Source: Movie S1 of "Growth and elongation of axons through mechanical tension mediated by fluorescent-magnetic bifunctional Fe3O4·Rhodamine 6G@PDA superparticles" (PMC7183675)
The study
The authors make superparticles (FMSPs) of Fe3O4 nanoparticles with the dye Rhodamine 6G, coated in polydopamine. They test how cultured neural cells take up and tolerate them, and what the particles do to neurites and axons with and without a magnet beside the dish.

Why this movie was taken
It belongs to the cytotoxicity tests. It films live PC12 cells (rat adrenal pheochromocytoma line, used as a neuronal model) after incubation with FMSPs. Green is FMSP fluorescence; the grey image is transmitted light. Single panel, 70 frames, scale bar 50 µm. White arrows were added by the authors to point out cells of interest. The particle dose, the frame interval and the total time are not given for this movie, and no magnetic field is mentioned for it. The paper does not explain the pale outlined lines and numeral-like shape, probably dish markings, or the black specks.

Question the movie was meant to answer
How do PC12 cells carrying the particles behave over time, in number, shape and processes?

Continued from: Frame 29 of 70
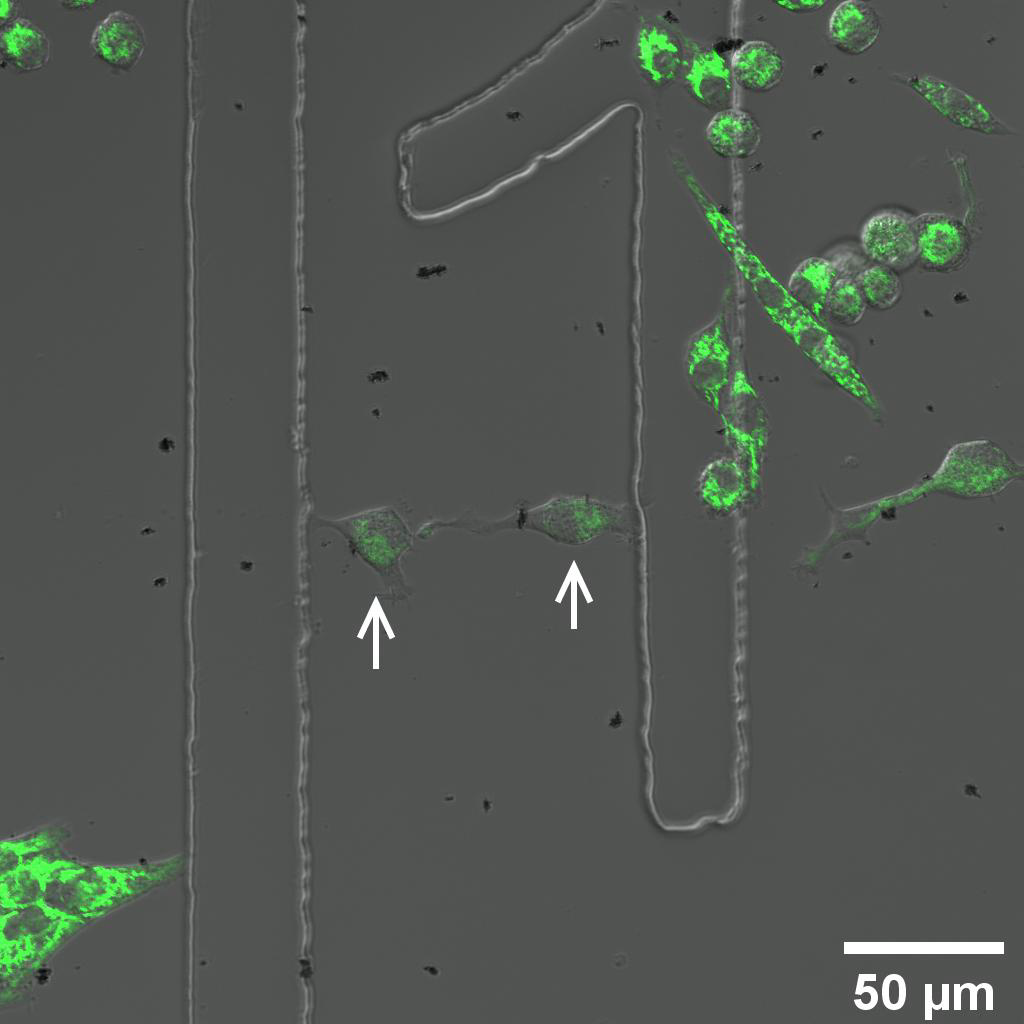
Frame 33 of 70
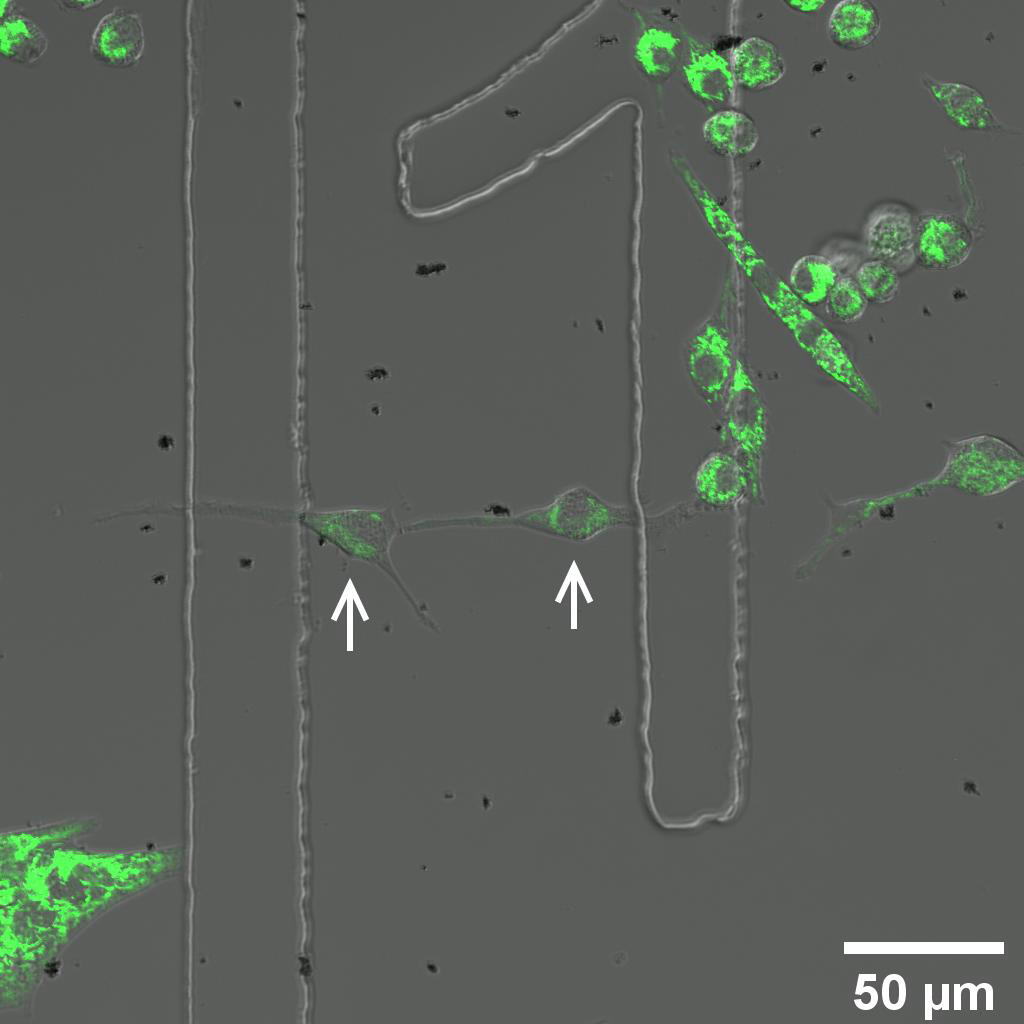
The far daughter becomes polarised again, turning its thin outer stub into a long process on the side where its parent's leading process collapsed. Growth comes in a burst: the process lengthens about 30 µm in one frame, then more slowly, reaching roughly 65 µm. Actin probably leads and microtubules fill in behind. It grows along the line of the very faint strand that the parent left there, so both daughters have now rebuilt a process on a parental track and my idea that only one inherited an old route was too narrow. Coincidence of direction cannot be excluded. Its ruffled side protrusion narrows into a thin process about 27 µm long, and the soma shifts some 8 µm toward the new long process.

Its sister becomes bipolar too, smoothing its rear process and sending a faint one up to the rounded cell at the cluster. The FMSP-positive swelling is no longer distinct, probably absorbed; whether the sisters are still joined is unclear.

The heavily loaded lower-left cell extends a second process by about 10 µm, so a heavy load does not block protrusion. The small spindle cell at upper right shortens.

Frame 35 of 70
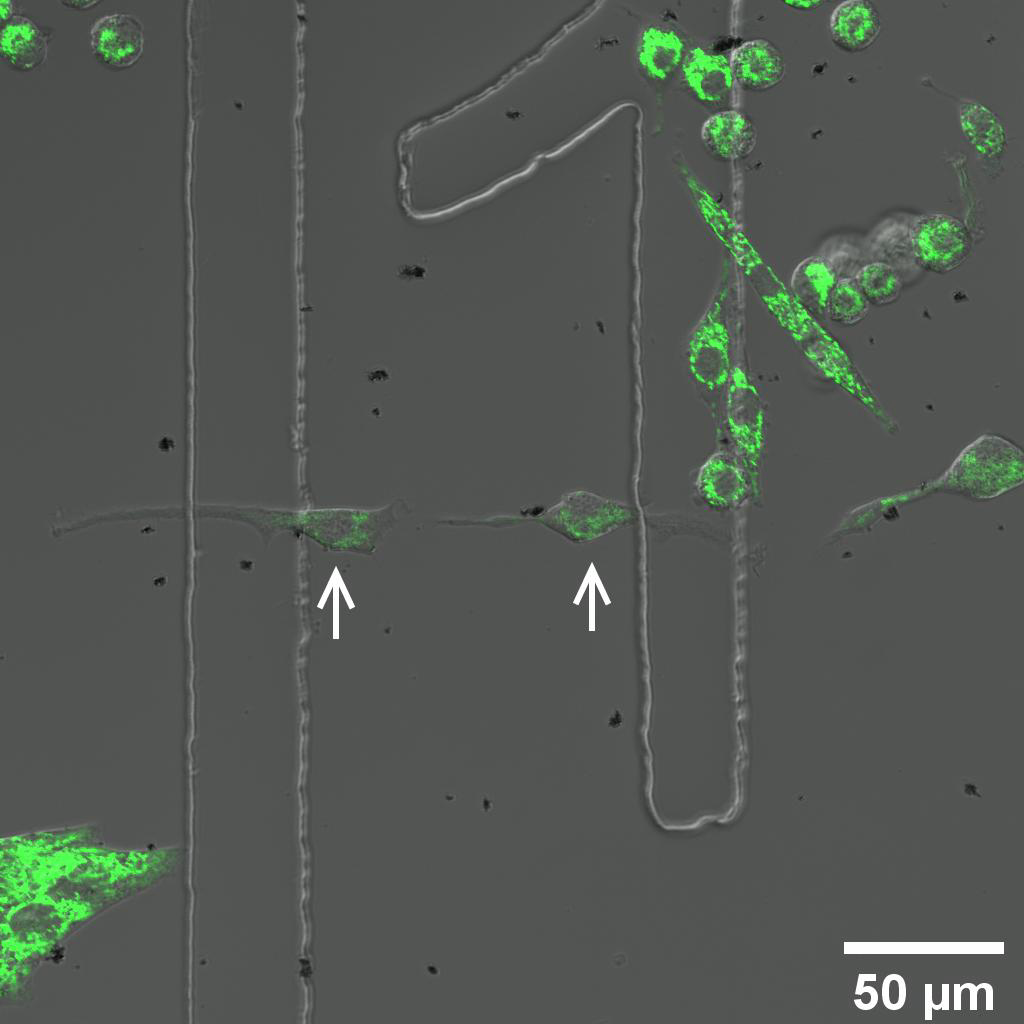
The two sisters now consolidate into separate, simpler cells. The far daughter loses its roughly 27 µm side process, which thins and then vanishes within the last frame, while its long outer process advances about 14 µm and the soma shifts the same way. Losing one protrusion as another grows suggests competition for actin, membrane and microtubule support, as in developing neurons.

Its sister pulls back its rear process by about 13 µm, again mostly in the last frame, as its soma moves slightly toward the cluster. Its front process widens and passes beneath the rounded cell, so that cell may not be its target. A gap of about 10 µm now separates the sisters, which favours completed abscission, though an unresolved thread remains possible.

The heavily loaded spindle cell thins and lengthens its lower end by about 8 µm, showing again that load does not block extension. The small spindle cell moves its soma about 10 µm, trailing a thin process, while the right-edge cell retracts its forked tip. One clump cell leaves focus, perhaps lifting.

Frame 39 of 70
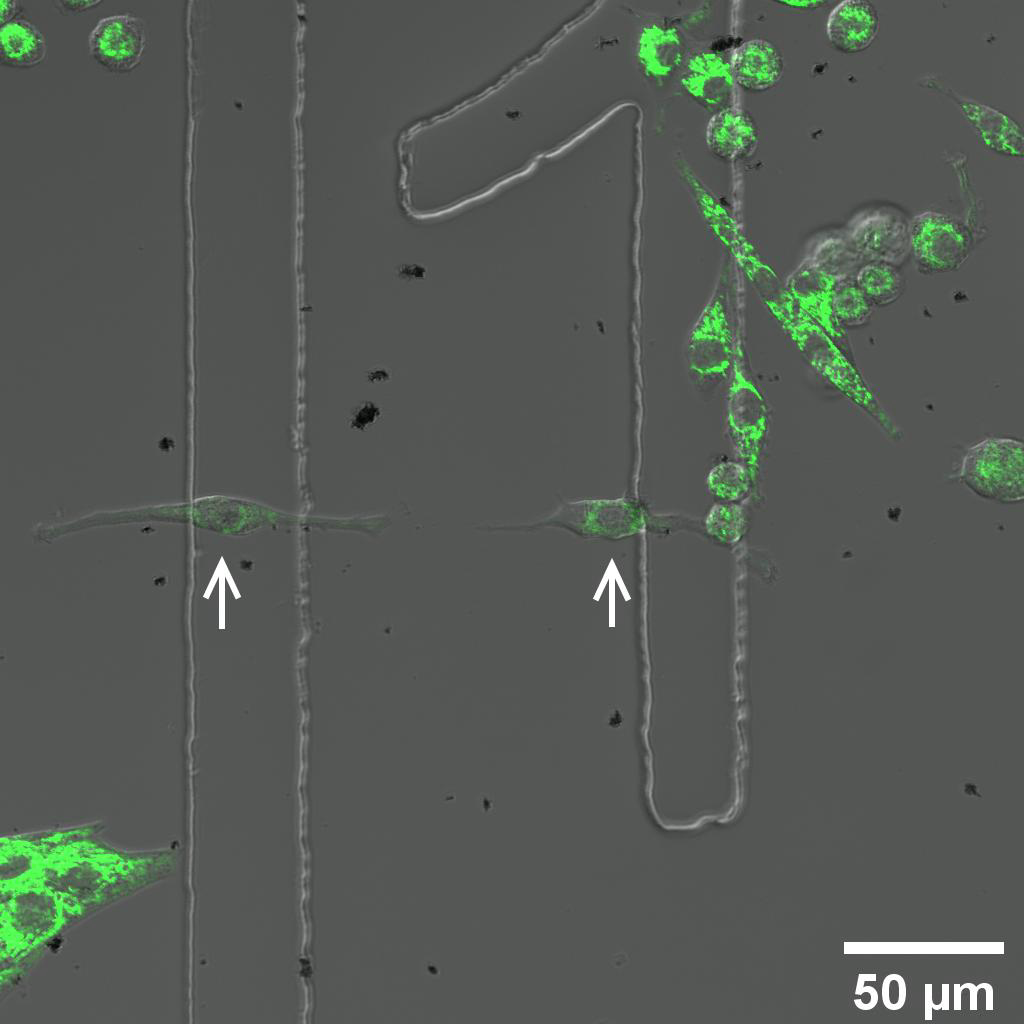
The far daughter moves its cell body along its long outer process, by about 36 µm, mostly in the first two frames. Both outer tips shift only about 5 µm, so cytoplasm and nucleus travel through an almost stationary cell outline, and the emptied rear becomes a trailing process. Actomyosin contraction and microtubule motors probably drive this. Its sister's rear process collapses by about 26 µm in one frame and then regrows roughly half of that as a thin tip, so the gap ends at nearly 30 µm; a sudden release with no link left behind makes abscission very likely.

The round cell at the cluster's lower end turns into a smooth sphere with dispersed FMSP signal and a less distinct nucleus-like oval, then gives way in the last frame to two touching spheres, each about 13 µm across, with similar FMSP signal and roughly its combined volume. This is probably division, in a cell more brightly loaded than the arrowed parent.

A bright clump cell spreads and its granules fan out, showing that its rounding was reversible. The right-edge cell does the opposite: its process collapses, mostly in the last frame, and its FMSP signal stays dispersed, suggesting mitotic entry, though cleavage must confirm it.

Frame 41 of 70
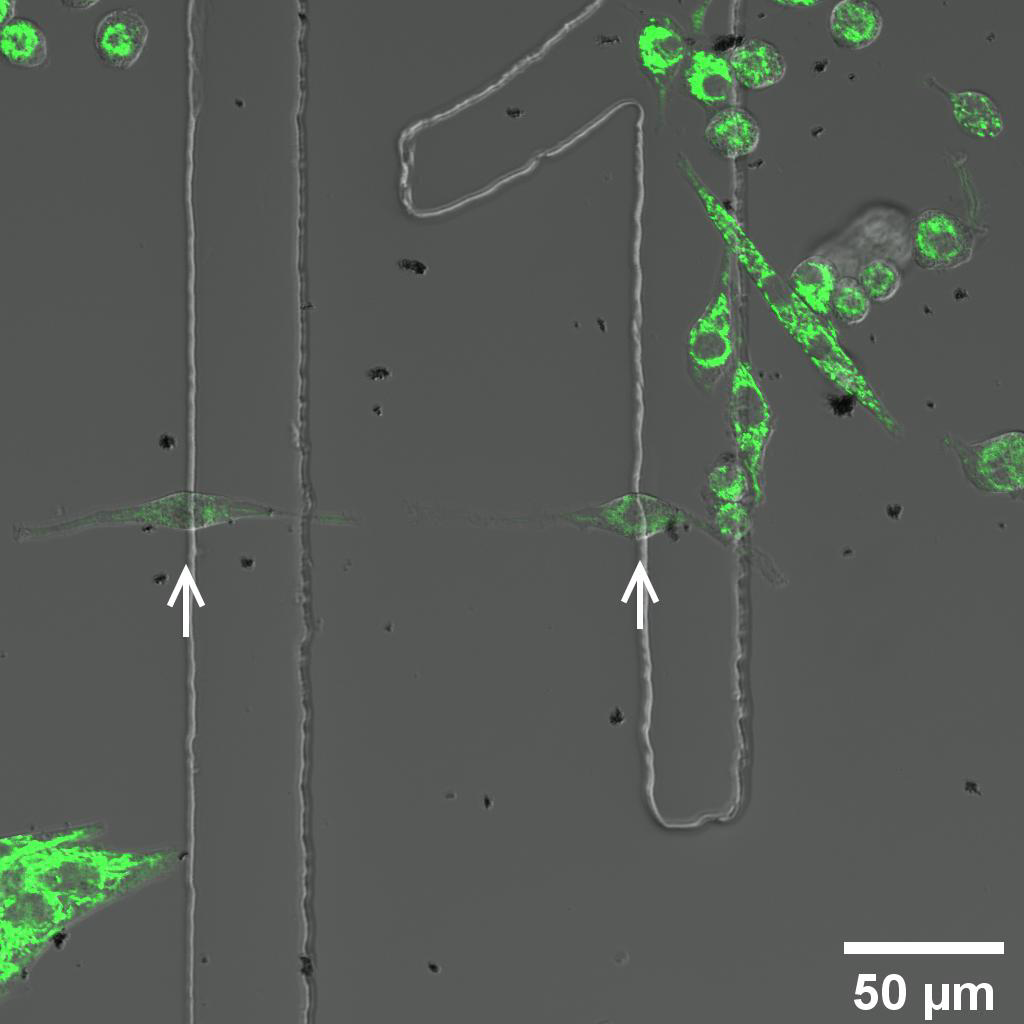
The sisters keep migrating apart, each toward its own outer side. The far daughter carries its soma about 13 µm outward while its leading tip gains some 7 µm and its rear tip gives up about 10 µm, so the whole cell now advances, probably as adhesions release behind and form ahead. Its sister moves its soma about 8 µm toward the cluster but sends its rear process the other way, back across the gap, by roughly 24 µm. The new part is broad, flat and faint, as expected of fresh actin-driven membrane not yet filled by microtubules, and its tip reaches a small remnant left in the gap earlier. The cell may be re-exploring ground it had released. Reconnection with the far daughter is not seen: a clear space remains between their tips.

The touching spheres stay paired and their outlines become irregular, which fits early respreading after division.

Correction: the right-edge cell regrows a tapered process without visible cleavage, so its rounding was probably not mitotic. The bright clump cell also reverses, rounding again in the last frame, while the small upper-right spindle cell compacts into an oval. Rounding alone therefore remains a poor sign of either mitosis or damage.

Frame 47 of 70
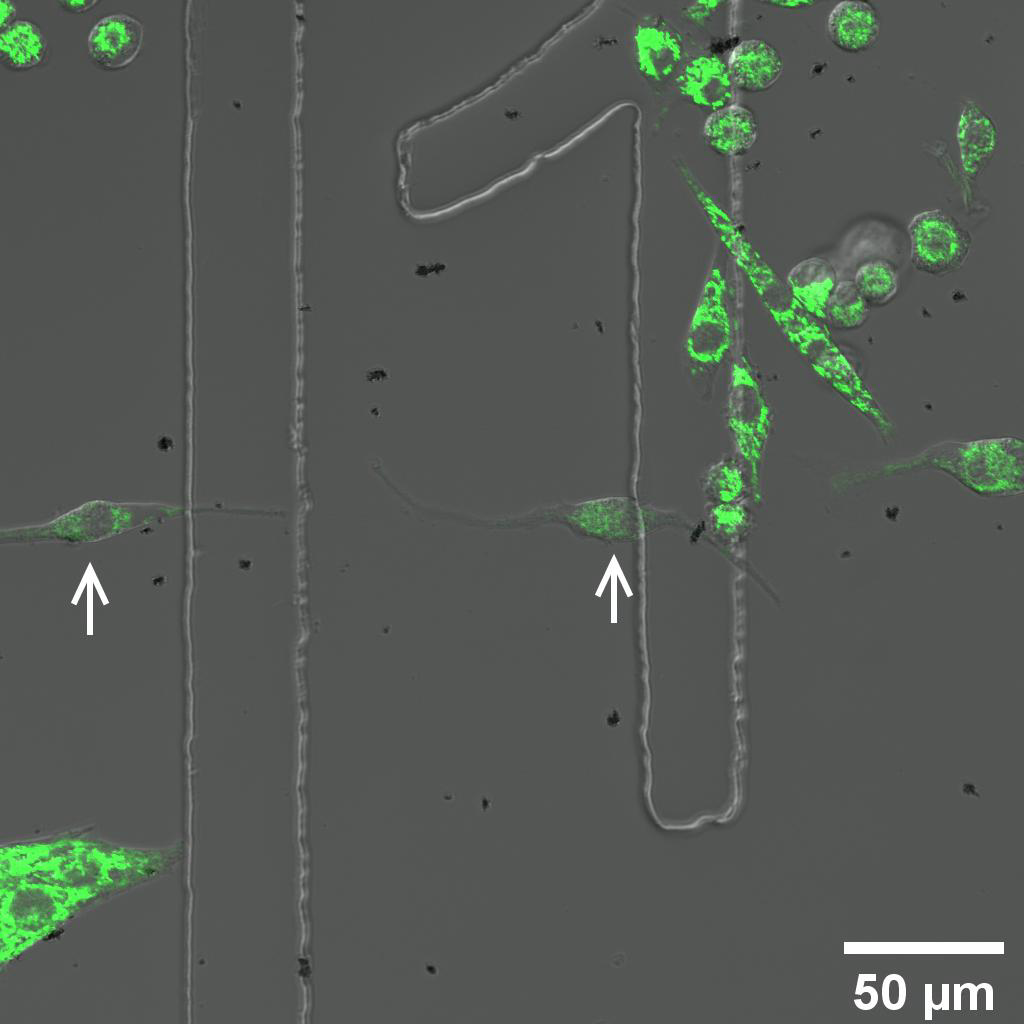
The far daughter keeps migrating away while its sister turns back. The far soma advances about 30 µm at a fairly steady pace, its leading process running out of view and its rear tip giving up roughly 20 µm, as expected when rear adhesions release behind ongoing traction. The sister moves about 8 µm away from the cluster and consolidates its new rear process, which narrows from a faint flat sheet into a continuous shaft roughly 60 µm long. Its tip turns upward off the sisters' shared axis, so it is a free end, further support for abscission.

FMSP signal rises in the sisters by about a third although neither divides or obviously compacts. Continued uptake, or dye escaping from particles into organelles, probably explains this; focus may contribute.

The right-edge cell extends a process by about 35 µm, mostly within one frame, confirming that its rounding was reversible. The small upper-right cell changes from oval back to spindle and sends a process toward the cell below. The touching spheres stay round while their FMSP granules become brighter and more clustered, so my early-respreading reading is weakened. The heavily loaded lower-left cell stays spread.

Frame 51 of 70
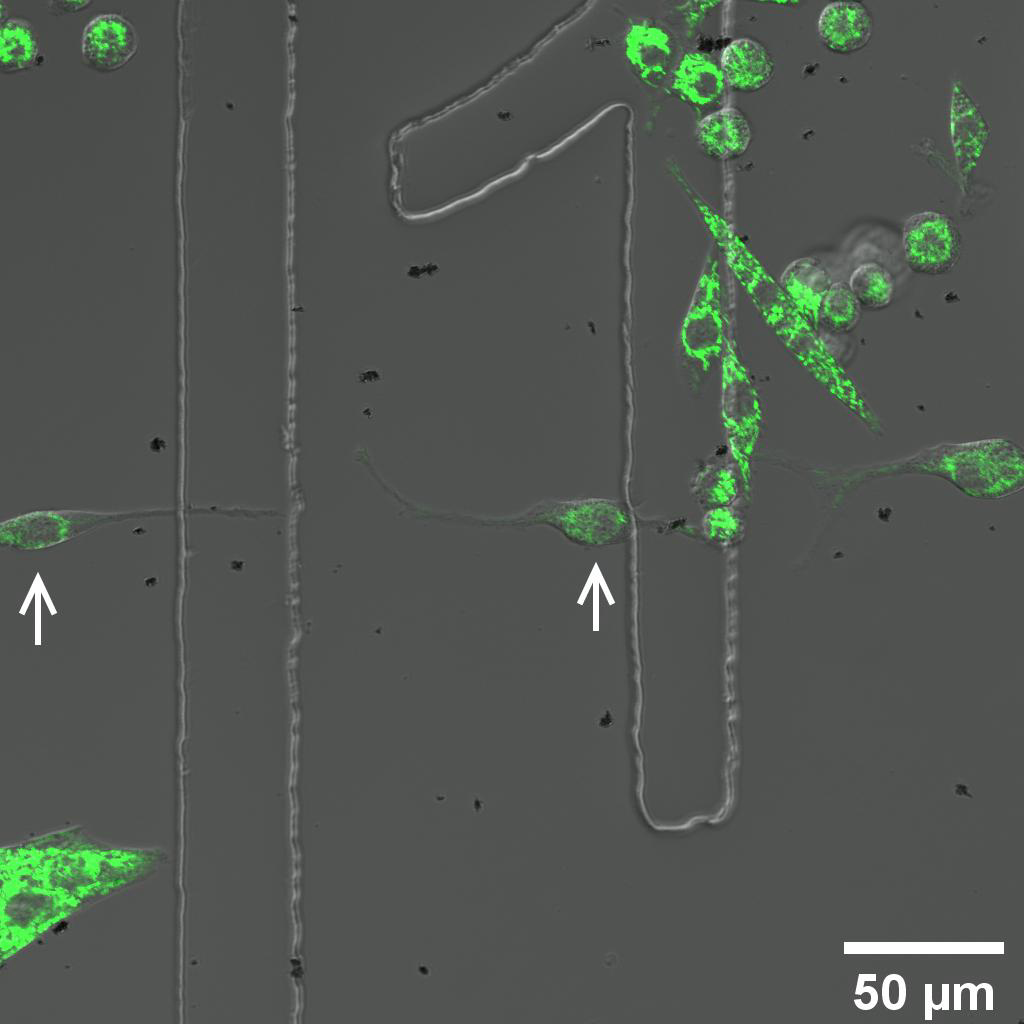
The far daughter shifts back from whole-cell migration to carrying its soma along an anchored outline. The soma moves about 15 µm further outward at a steady pace, while the rear tip holds its place and the trailing process lengthens behind it. Rear adhesions probably persist for now while actomyosin and microtubule motors move the nucleus.

Its sister hardly moves its soma but rebalances its processes. The branch that ran past the touching spheres disappears over about 30 µm, mostly after frame 49, while the opposite tip advances about 4 µm with a small expanded end. The black aggregate on the shortening side moves about 5 µm toward the soma, as expected if it sticks to a retracting membrane.

The right-edge cell extends and forks its process, with one branch about 20 µm longer and nearly at the cluster, so exploration continues; focus drift may exaggerate when thin branches appear. The upper touching sphere becomes wrinkled, either ruffling or blebbing. No new division is visible.

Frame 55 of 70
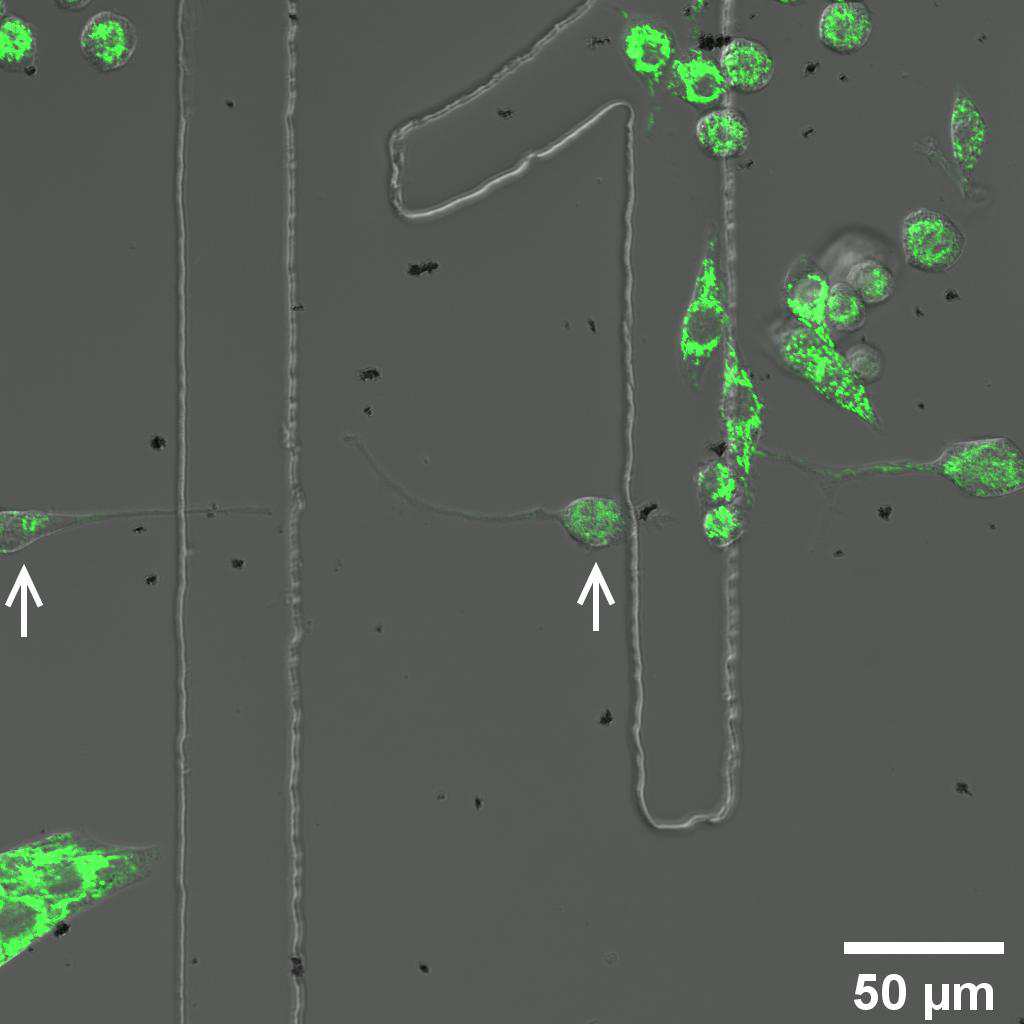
The heavily loaded spindle suddenly lets go at one end and contracts toward the other. Through frame 53 it stays about 105 µm long; by frame 54 its upper arm has collapsed by about 40 µm, and the remaining body is now roughly 45 µm long. Its lower tip barely moves, so adhesions probably failed at the upper end while actomyosin tension pulled the cytoplasm toward the intact anchor. The spindle has carried two nucleus-like ovals since the first frame, and a blurred, rounded body appears at its upper end as the arm goes. It may therefore be two cells lying end to end, the upper one rounding out of focus, rather than one cell shortening. No clear blebs appear; damage cannot be excluded.

The sister near the cluster loses its short front process and compacts to about 19 µm, with dispersed FMSP. The black aggregate moves another 9 µm toward it, again as if carried by retracting membrane. Its thin rear process persists, so this is polarised retraction or, possibly, mitotic entry. The far daughter's soma continues out of view, its rear tip almost fixed.

The right-edge cell keeps both branches of its forked process. FMSP granules concentrate along the one reaching the cluster, suggesting that it is becoming the main shaft.

